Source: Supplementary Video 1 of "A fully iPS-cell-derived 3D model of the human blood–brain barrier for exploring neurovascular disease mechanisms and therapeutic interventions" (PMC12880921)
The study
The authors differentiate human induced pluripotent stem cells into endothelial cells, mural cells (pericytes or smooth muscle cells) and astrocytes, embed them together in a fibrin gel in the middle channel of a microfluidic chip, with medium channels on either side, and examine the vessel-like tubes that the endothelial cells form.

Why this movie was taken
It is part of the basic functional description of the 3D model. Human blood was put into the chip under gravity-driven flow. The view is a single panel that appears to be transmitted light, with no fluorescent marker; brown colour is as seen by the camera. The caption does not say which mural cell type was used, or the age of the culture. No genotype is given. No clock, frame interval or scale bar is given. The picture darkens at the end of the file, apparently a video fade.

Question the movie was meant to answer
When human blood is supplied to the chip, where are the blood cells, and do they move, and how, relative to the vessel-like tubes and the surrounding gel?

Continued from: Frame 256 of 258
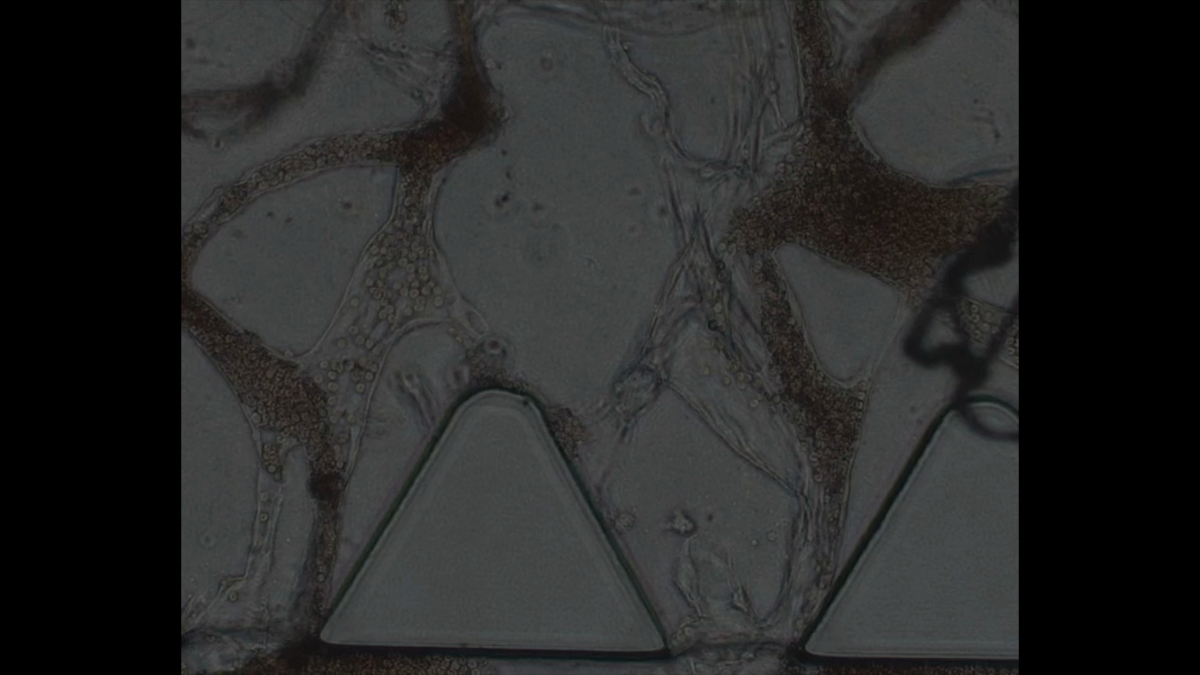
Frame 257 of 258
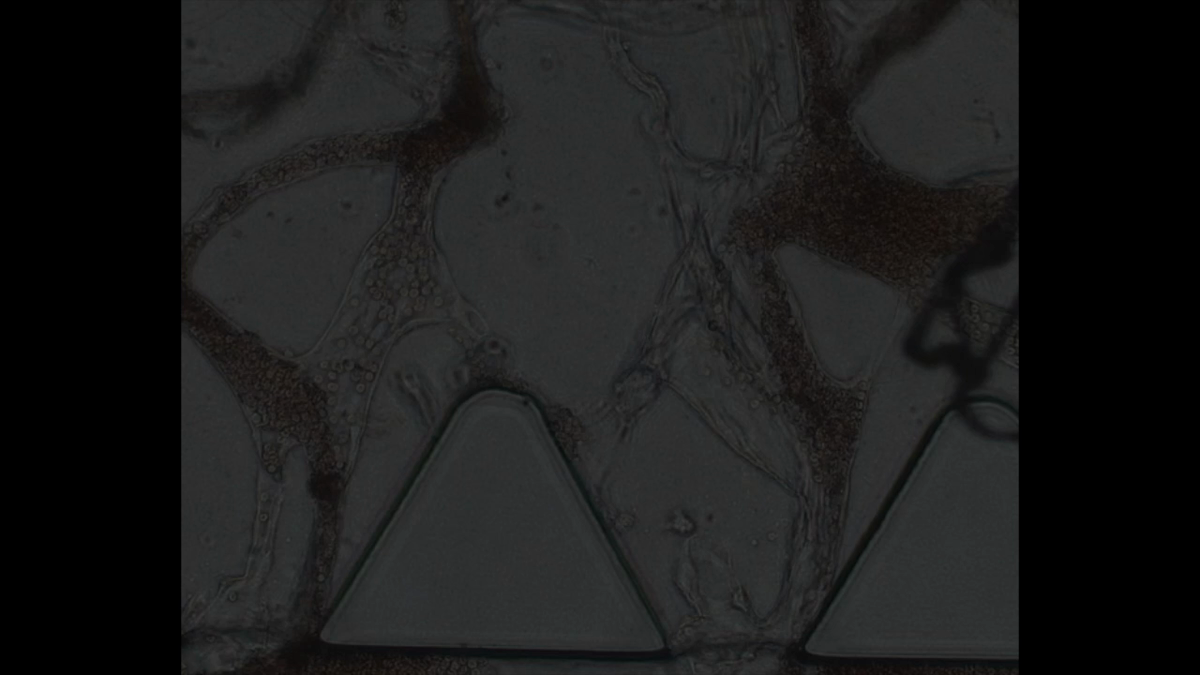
The blood barely moves over this single-frame step, with a trace of channelward creep still detectable in the feeding tube. In the segment by the other post, the loose red cells, the pair in the narrow branch and the cluster at its mouth all keep their places. A bright ring in the lumen beyond the dense knot also stays put, but it has held that place since the opening frame, so it is probably fixed to the wall and says nothing about passing blood.

The evidence for perfusion through connected lumens is the earlier shared pushes, surge and brief reversal. Most endothelial walls retained red cells through them. The exception is the tapering tip, where cells repeatedly passed outside the visible wall toward the post; a local gap or an unseen lumen would explain it. The path among the slender strands behaves like a side lumen, but a leak there is not excluded. Red-cell retention does not test the barrier to small molecules.

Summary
IPS-cell-derived endothelial cells, grown in fibrin with mural cells and astrocytes, form a branching network of lumens that human red cells already fill at frame 1. The opening image is held until about frame 90. From then on blood flows toward the medium channel in every path that can be followed, faster in the feeding tube and right-hand descending tube than in the sparse segment by the first post. Flow comes in pushes about 20 frames apart (near 94, 112, 131, 151, 171, 190, 210, 230 and 249) with slow creep between them.

The push at 131 is an abrupt surge that smears cells into streaks, flushes the side pocket and narrow branch, and then decays. Near 185–188 the blood briefly reverses throughout the connected network. Creep continues into the fade. The walls do not move with the pushes, so the rhythm probably comes from the external drive; steady gravity alone would not give it. Without a clock or scale bar, speeds are unknown.

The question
Red cells lie mainly inside the endothelial tubes and the medium channel, and most open gel stays clear. They move along the lumens in synchronous pulses, net channelward, with one short reversal. Shared timing shows that the lumens are hydraulically connected, although inlet-to-outlet transit of one cell is not shown.

Retention is good but not complete. At the tapering tip above the first post, a cell lies across the wall line by frame 118, several sweep past it at 132–134, and more follow in single file through 246, along the outside of a slender cell to the post clusters. No second wall is visible there, so a local gap is likely and an unseen lumen possible. No other crossing is seen. Small-molecule permeability is not tested.

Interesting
1. Pushes recur about every 20 frames and once reverse (frames 185–188). The pattern is clear; its source is not shown. Recording the pressure in both side channels would decide between a rocking or pumped drive and handling of the chip.

2. Red cells leave the sparse segment at one fixed spot and collect along the post (frames 118–246). They pass as round rings without squeezing, which suits an open gap more than slow passage through the endothelium. I moderately favour a gap. Confocal imaging of junctions and basement membrane there, with a large dextran perfused, would test it.

3. Packed and sparse blood run side by side where two branches meet at the fork (frames 1, 118, 248). In other microchannel networks, red cells divide unequally at diverging branches and flow history matters [PMC6941945], so uneven sharing upstream is a likely cause. Below the fork a knot darkens after the surge. Blood beyond it still steps forward with later pushes, so it is at most a partial plug. Staining for fibrin and platelets and imaging in depth would separate plug from overlap.

4. Cells among the slender strands refill after the surge, reverse with the main stream and rejoin the descending tube (frames 150–250). I favour a parallel side lumen; junction staining would test it.

